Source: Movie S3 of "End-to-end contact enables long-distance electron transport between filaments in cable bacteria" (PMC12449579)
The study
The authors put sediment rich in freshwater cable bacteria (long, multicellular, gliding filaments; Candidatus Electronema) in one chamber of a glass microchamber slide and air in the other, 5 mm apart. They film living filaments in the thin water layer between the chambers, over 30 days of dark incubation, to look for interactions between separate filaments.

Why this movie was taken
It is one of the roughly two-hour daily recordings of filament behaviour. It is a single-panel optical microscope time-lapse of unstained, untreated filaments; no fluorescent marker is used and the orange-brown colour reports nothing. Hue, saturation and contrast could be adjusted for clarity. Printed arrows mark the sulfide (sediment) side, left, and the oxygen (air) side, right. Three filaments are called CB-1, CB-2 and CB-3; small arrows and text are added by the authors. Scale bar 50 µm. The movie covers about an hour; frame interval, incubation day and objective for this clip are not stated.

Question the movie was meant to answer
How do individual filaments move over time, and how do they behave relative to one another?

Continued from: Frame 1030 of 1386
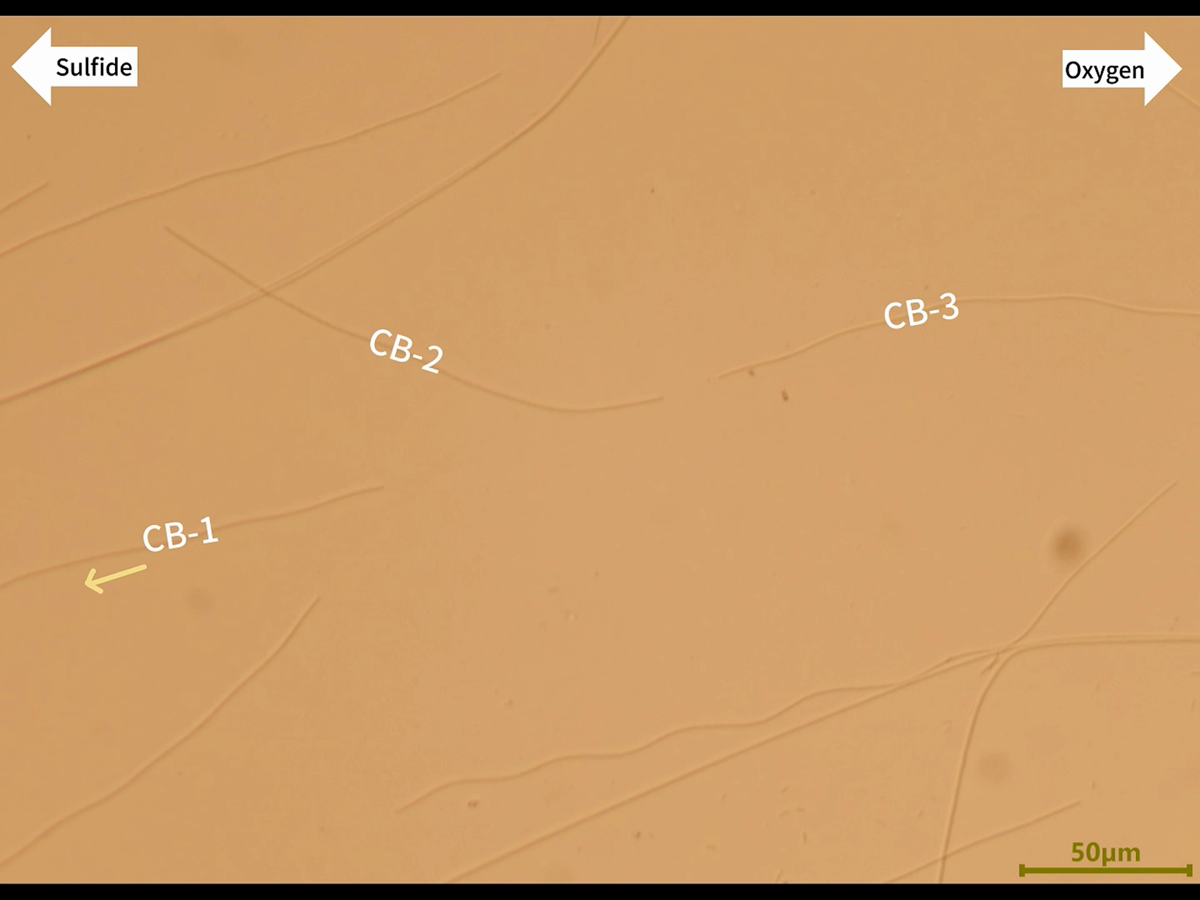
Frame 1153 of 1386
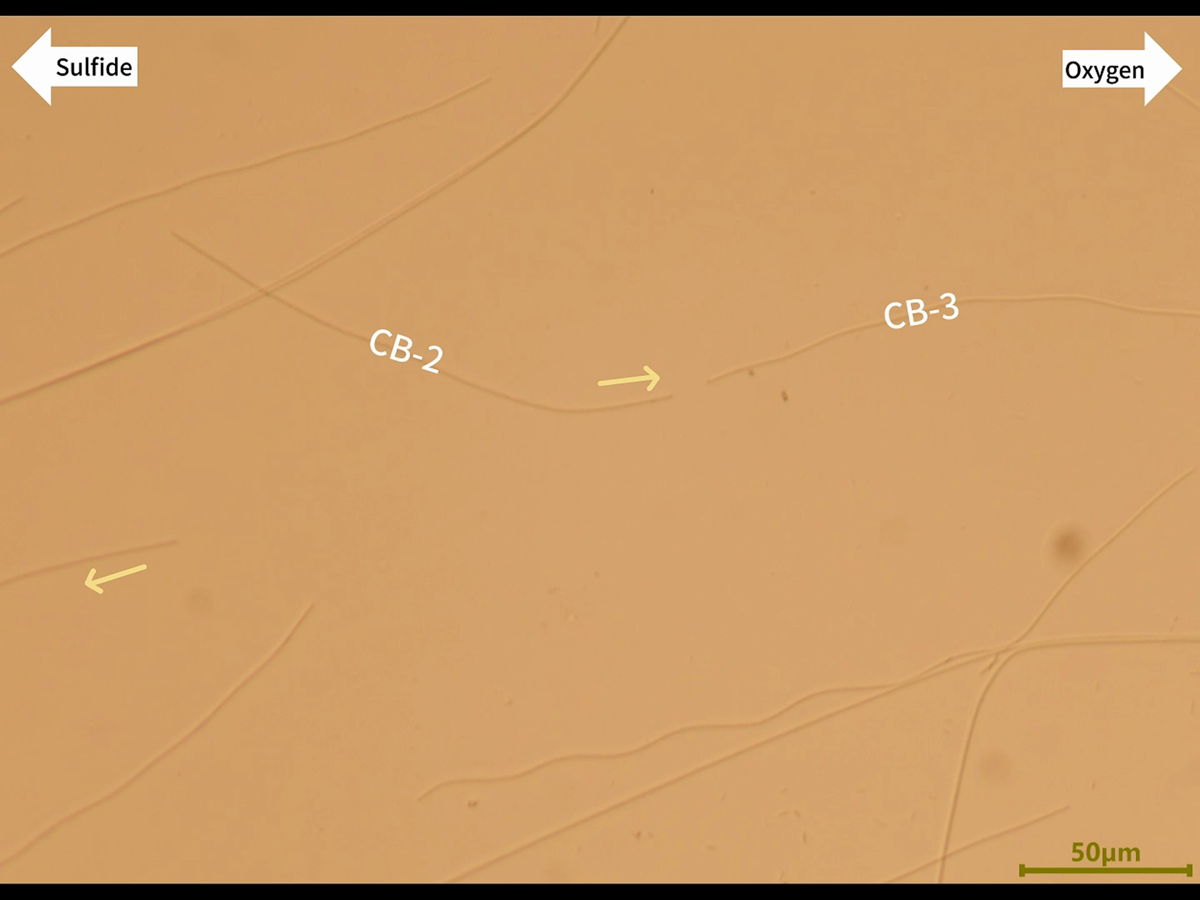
CB-2 and CB-3 are gliding toward each other again while CB-1 leaves the group. CB-3 has reversed from its retreat, so CB-2 is no longer simply trailing it. Its end comes back about 3 µm toward sulfide while specks beside it stay put. Both ends of CB-2 advance about 3 µm toward oxygen, and the open water shrinks from about 17 to 11 µm. CB-3 turned with no visible contact at this end, so a diffusible cue, a shared trail or spontaneous reversal fits better than touch here.

CB-1 withdraws about 60 µm toward sulfide along its own track, without turning back. With even frame spacing it accelerates from roughly 8 to 18 µm/min, while CB-2 and CB-3 manage about 0.6 µm/min each. Filaments in the same water layer thus differ more than tenfold in speed, probably through their own motor activity or their grip on the glass. CB-1 could be seeking sulfide, but its earlier shuttling makes that uncertain. Other filaments still move both ways.

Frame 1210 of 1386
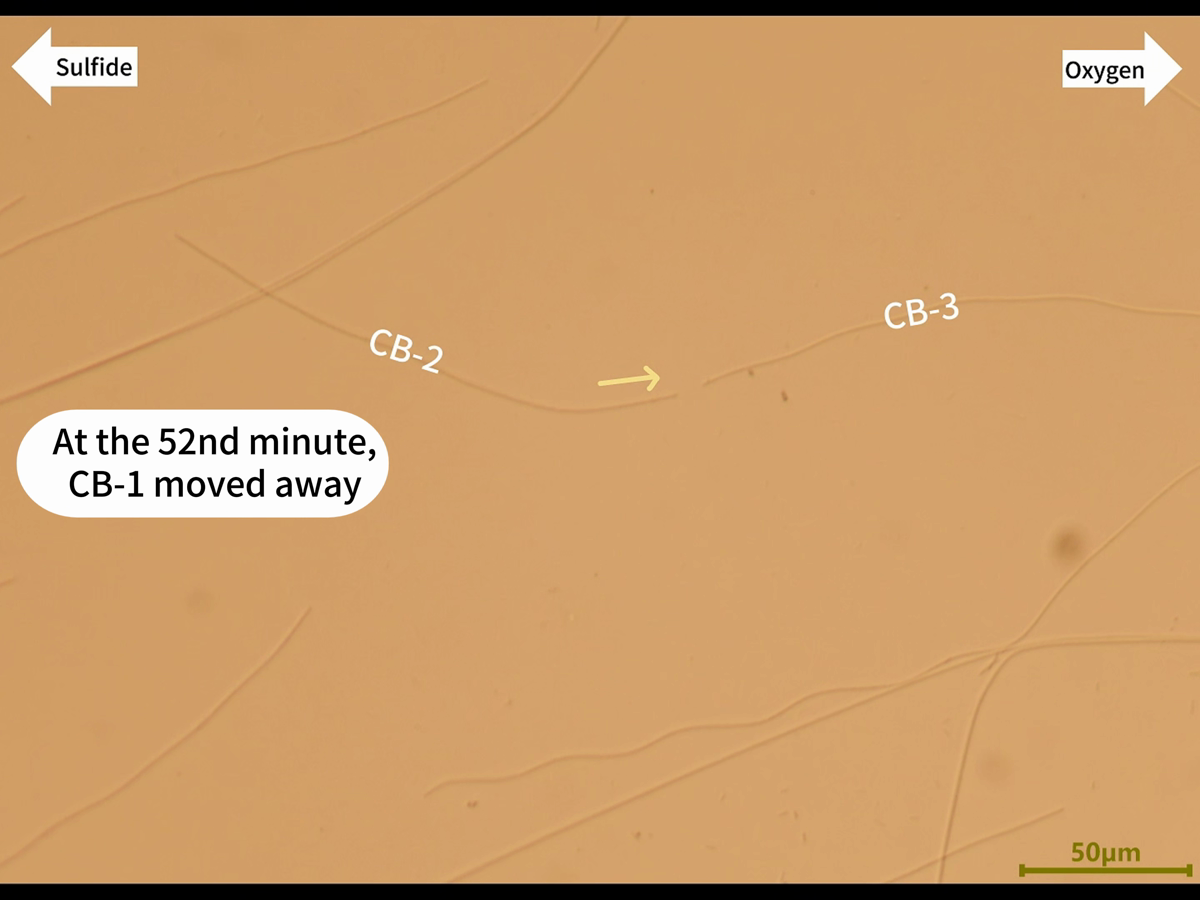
CB-1 abandons the encounter while CB-2 and CB-3 keep closing, so their approach does not need CB-1 beside them. CB-1 glides another 50 µm or so toward sulfide without turning, until only a trace of its end remains in view. With even frame spacing it averages about 20 µm/min, unevenly; the authors' 52nd-minute caption agrees with that time scale. It may be returning to its electron donor, but another shuttling reversal out of view is equally possible.

CB-2's two ends both shift about 1.5–2 µm toward oxygen and CB-3's end comes roughly 1 µm toward sulfide, cutting the clear water from about 11 to 8 µm. CB-2, about 160 µm long, is far too short to span the 5 mm between chambers. It would gain if contact let it share electrons, but nothing here shows that, and a shared slime trail could equally align the tips. Other free ends creep 2–3 µm both ways, so flow still cannot explain the approach.

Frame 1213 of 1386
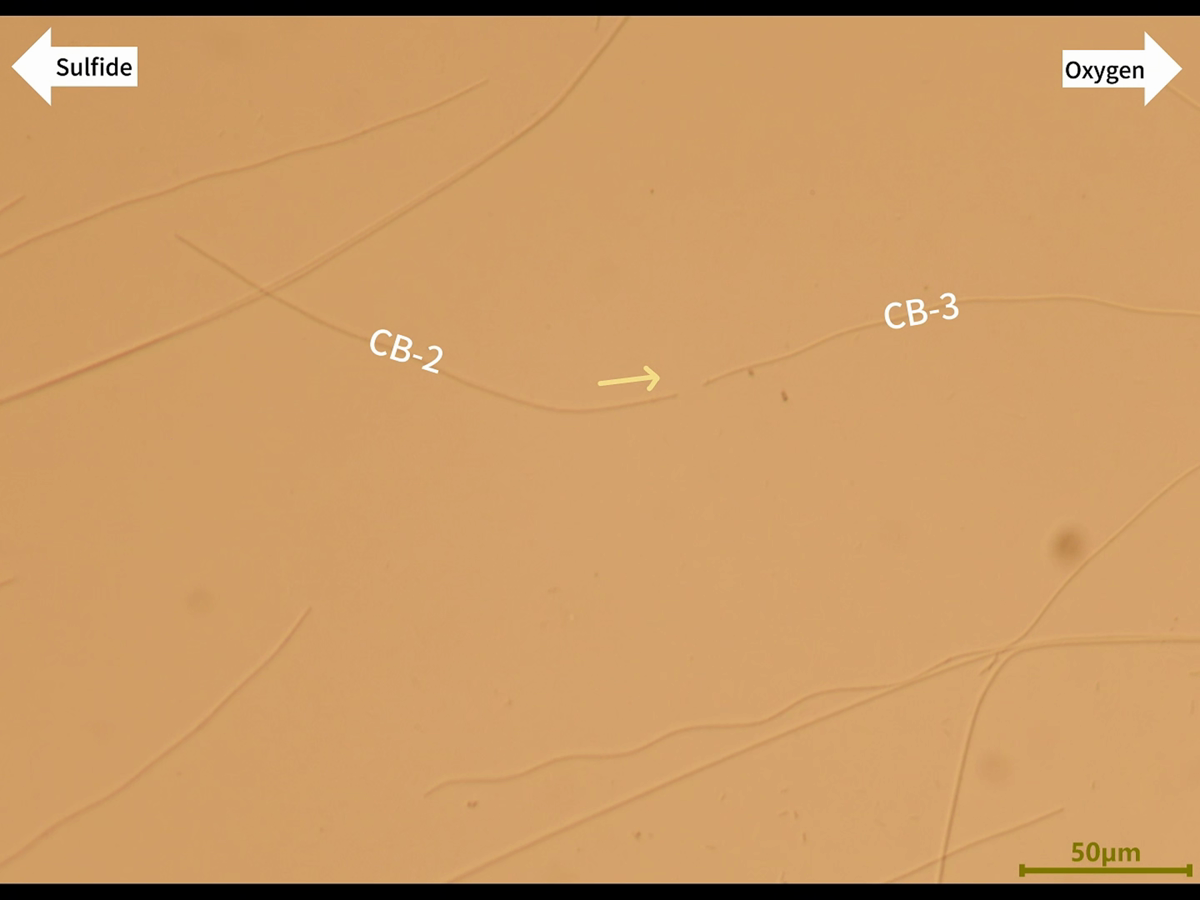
The arrangement is unchanged, but these frames repeat one held picture, so the stillness says nothing about whether any filament has paused. CB-2 and CB-3 still face each other across about 7–8 µm of clear water. At their recent pace of well under 1 µm/min they would have closed it by only about 0.1 µm even if about 8 s had passed.

Only a short end of CB-1 remains in view toward the sulfide side, continuing its own track. At its recent pace of about 20 µm/min, CB-1 would need only some 15 s of gliding to leave the field, and it may yet reverse as it has several times before.

With the caption gone, the water behind CB-2 holds no broken piece or visible strand of CB-1, so nothing suggests that CB-1 left part of itself behind. A slime trail could still be there, invisible without stain, and could guide a return.

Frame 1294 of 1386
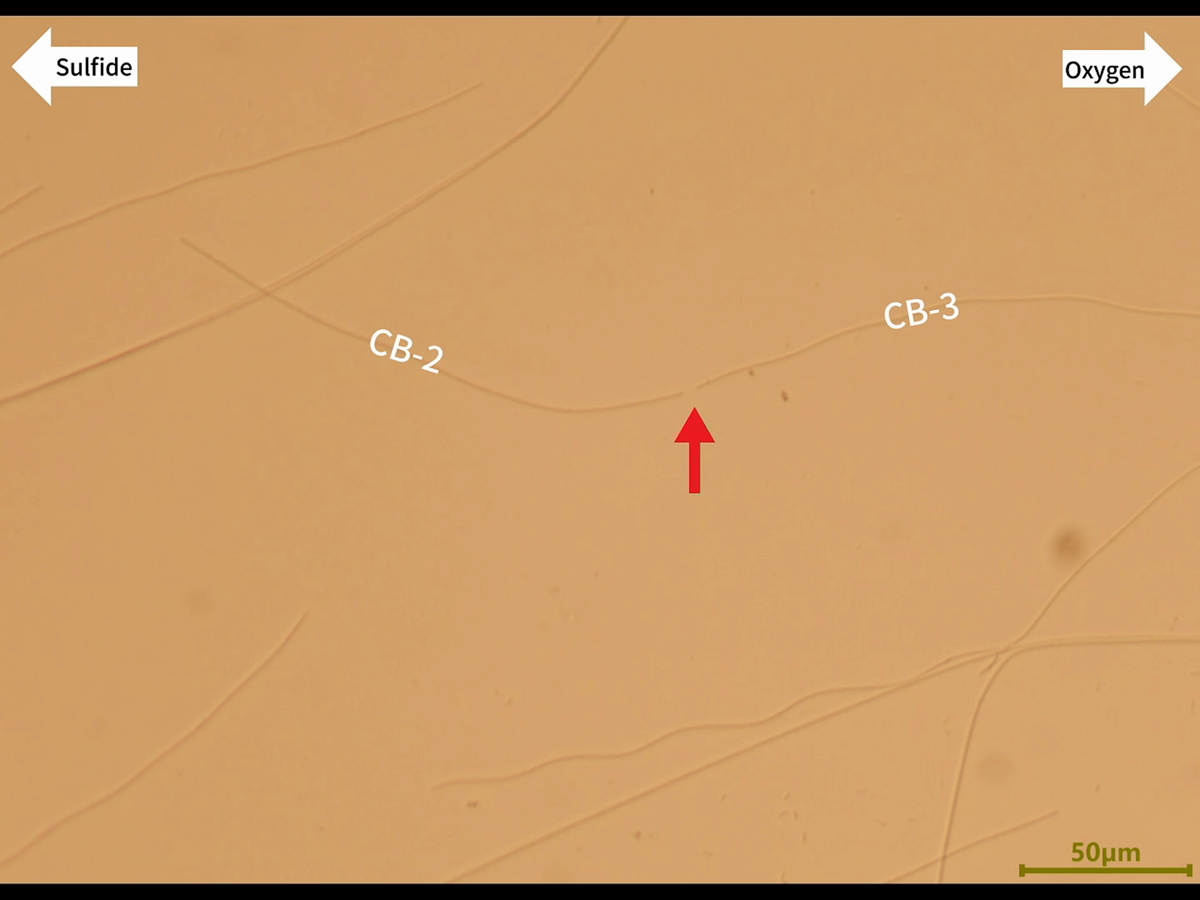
CB-2 and CB-3 continue their slow approach to within about 4 µm, with CB-3 contributing at least as much as CB-2. CB-3's end glides about 2 µm toward sulfide, while CB-2's two ends both shift about 1.5–2 µm toward oxygen. With even frame spacing, each moves below 1 µm/min. The authors' new arrow points at the meeting place, but clear water still separates the tips, so contact is not yet visible; as in the CB-1–CB-3 encounter, unseen slime or faint end cells could bridge the gap.

The last short end of CB-1 slips out of view at once, so it kept withdrawing without a pause, and the approach continues with no third filament visible beside the gap.

CB-2 and CB-3 stay aligned, which fits sensing of a partner or reuse of the path on which they nearly met before. Several other free ends retreat 1–2 µm toward sulfide while others shift 2–6 µm toward oxygen, so convergence remains specific to this pair and not a group-wide response.

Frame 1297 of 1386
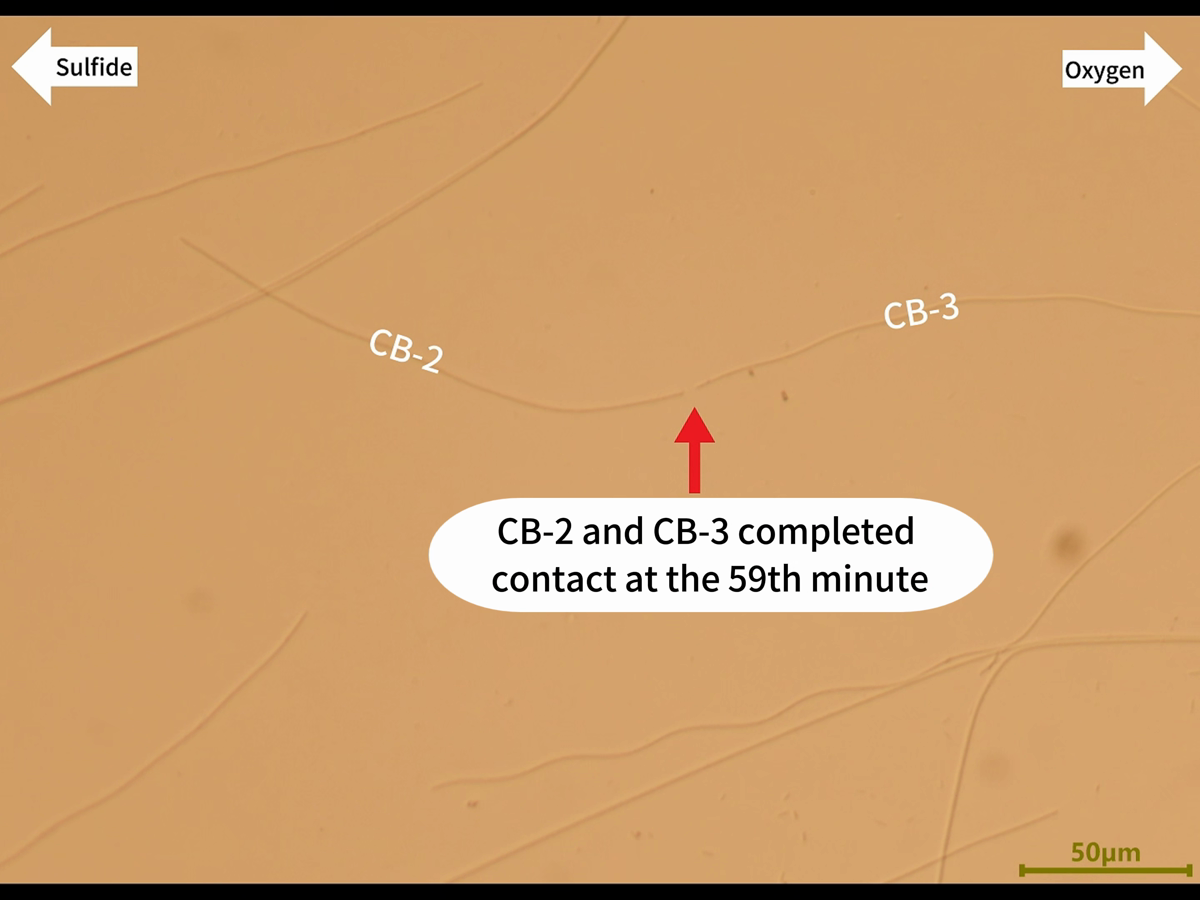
CB-2 and CB-3 hold their places with their ends aligned, and the authors now mark contact as completed at the 59th minute. About 4 µm of clear water still seems to separate the tips, so I cannot confirm that cells touch. The stillness is uninformative: this interval lasts only seconds, and at their recent pace the two would close the gap by roughly 0.1 µm.

The CB-1–CB-3 contact caption also appeared before the gap visibly closed, so this one may simply be early. The captions do follow an even frame count: CB-1 and CB-3 met at about frame 270 for the 12th minute, parted at about 470 for the 20th, and CB-1 left at about 1215 for the 52nd. Contact at the 59th minute would then fall some 65 frames from now. That count cannot be the whole truth of elapsed time, because the middle stretch shows every filament about five times faster, so the real recording was probably longer than an hour.

If the tips do join, CB-3 will have met two partners in turn, which would suggest that end-to-end contacts are exchangeable. Whether it would be electrical remains unknown, and a shared trail could still explain the alignment.

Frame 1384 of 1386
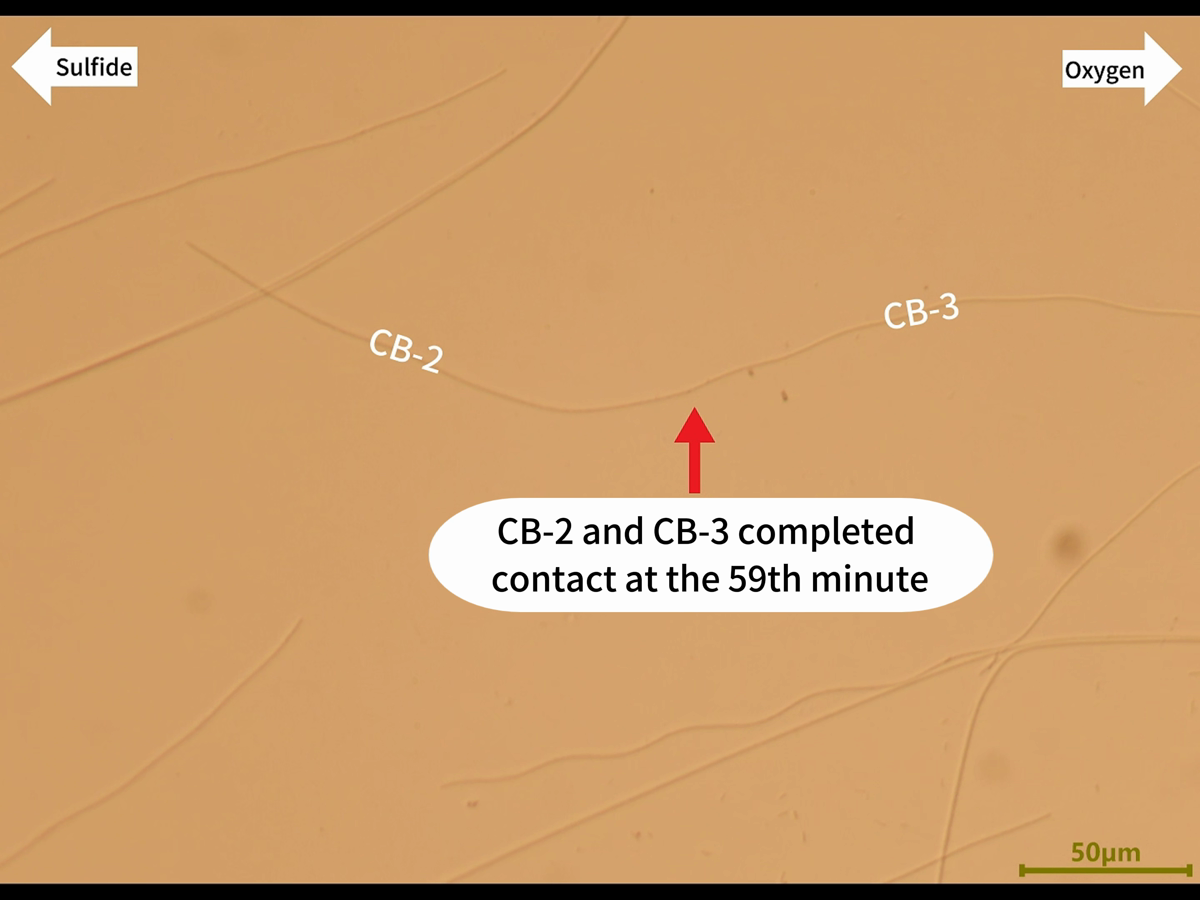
CB-2 and CB-3 have now met: the last clear water between their tips has closed, and they form one continuous line, joined or slightly overlapping. This supports the authors' call, with contact again becoming visible after the caption. CB-2's sulfide-facing end advances about 2 µm toward oxygen, too little to close the 4 µm gap alone, so CB-3 probably covered the rest. Neither tip has obviously slid past the other.

CB-3 has thus met CB-1 and then CB-2 at an end, so end-to-end partners appear exchangeable. If electrons can cross such junctions, CB-2 could gain reach toward oxygen through CB-3, but the movie shows neither current nor joined envelopes, and two filaments sharing a slime trail would also meet this way. The clip ends too soon to show whether this contact, like CB-1–CB-3, is temporary. Other free ends still glide 2–8 µm in both directions, so flow did not bring the pair together.

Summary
Cable bacteria are single files of cells in a shared envelope. In other work, fibres in the envelope carry electrons from sulfide oxidation to oxygen reduction. Here each filament glides and reverses independently while specks stay put, which argues against flow. Minutes follow the authors' captions, which match an even frame count. In frames 601–1020, however, all filaments move about five times farther per frame, almost certainly because time is sampled more sparsely, so true durations and speeds there are uncertain.

CB-1 retreats, turns (about frame 100) and meets CB-3 end to end (gap closed by about frame 270, captioned 12 min). The joined ends shift about 6 µm toward oxygen together, then part (about frame 470, captioned 20 min). CB-2 slides along CB-1 and overtakes it (about frame 612). CB-1 returns to CB-2's tip (frame 682), and both turn back from CB-3 about 5 µm short of it (about frame 690). CB-1 then shuttles over up to 90 µm, twice more meeting CB-2's side, and leaves toward sulfide at about 20 µm/min (captioned 52 min). CB-2 and CB-3 approach at under 1 µm/min and join (captioned 59 min; gap closed by about frame 1372).

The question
The movie answers this partly. Movement is clear: filaments glide both ways along their length, pause, change speed and reverse, without group coordination. Their behaviour toward one another is also visible: CB-1 and CB-3 meet end to end, move together and separate (frames 270–529); CB-1 and CB-2 repeatedly lie side by side, pass and part (frames 1–865); and CB-2 later meets CB-3 (frames 1153–1384). CB-3 thus changes partner. The first end contact and the side-by-side overlaps were reversible; the second end contact's duration is not shown. Another of the authors' clips, Movie S2, shows a different pair meet and part in the same way. Whether filaments seek each other or share tracks, and whether electrons cross, is not answered. Tip contact is at the limit of resolution.

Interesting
CB-2 keeps its bend in nearly the same place while its ends shift (frames 1, 682, 1384), and the two end contacts form within a few micrometres of each other. Filaments probably follow fixed tracks, perhaps slime, as gliding cyanobacterial filaments seem to (PMC12286601). I am fairly sure of the track-following, unsure of its cause. Lectin staining, or moving filaments onto fresh glass, would test it.

CB-2 turned toward oxygen twice, at about frames 240 and 940, each time with its sulfide-facing tip lying on the same neighbour. Touch at that end may trigger reversal, so an untouched oxygen-facing tip does not exclude contact. Confidence is low, with two events, and CB-2's turn at frame 690 had no visible tip contact. Removing the neighbour, or placing an inert obstacle there, would test it.

CB-2's two ends, about 160 µm apart, reverse together, so its cells probably coordinate direction by a chemical, electrical or mechanical signal; in filamentous cyanobacteria quick reversals also need cells to act together (PMC12286601). I am confident of the joint movement, not the signal. Laser-cutting a filament and comparing the halves' reversals would help.

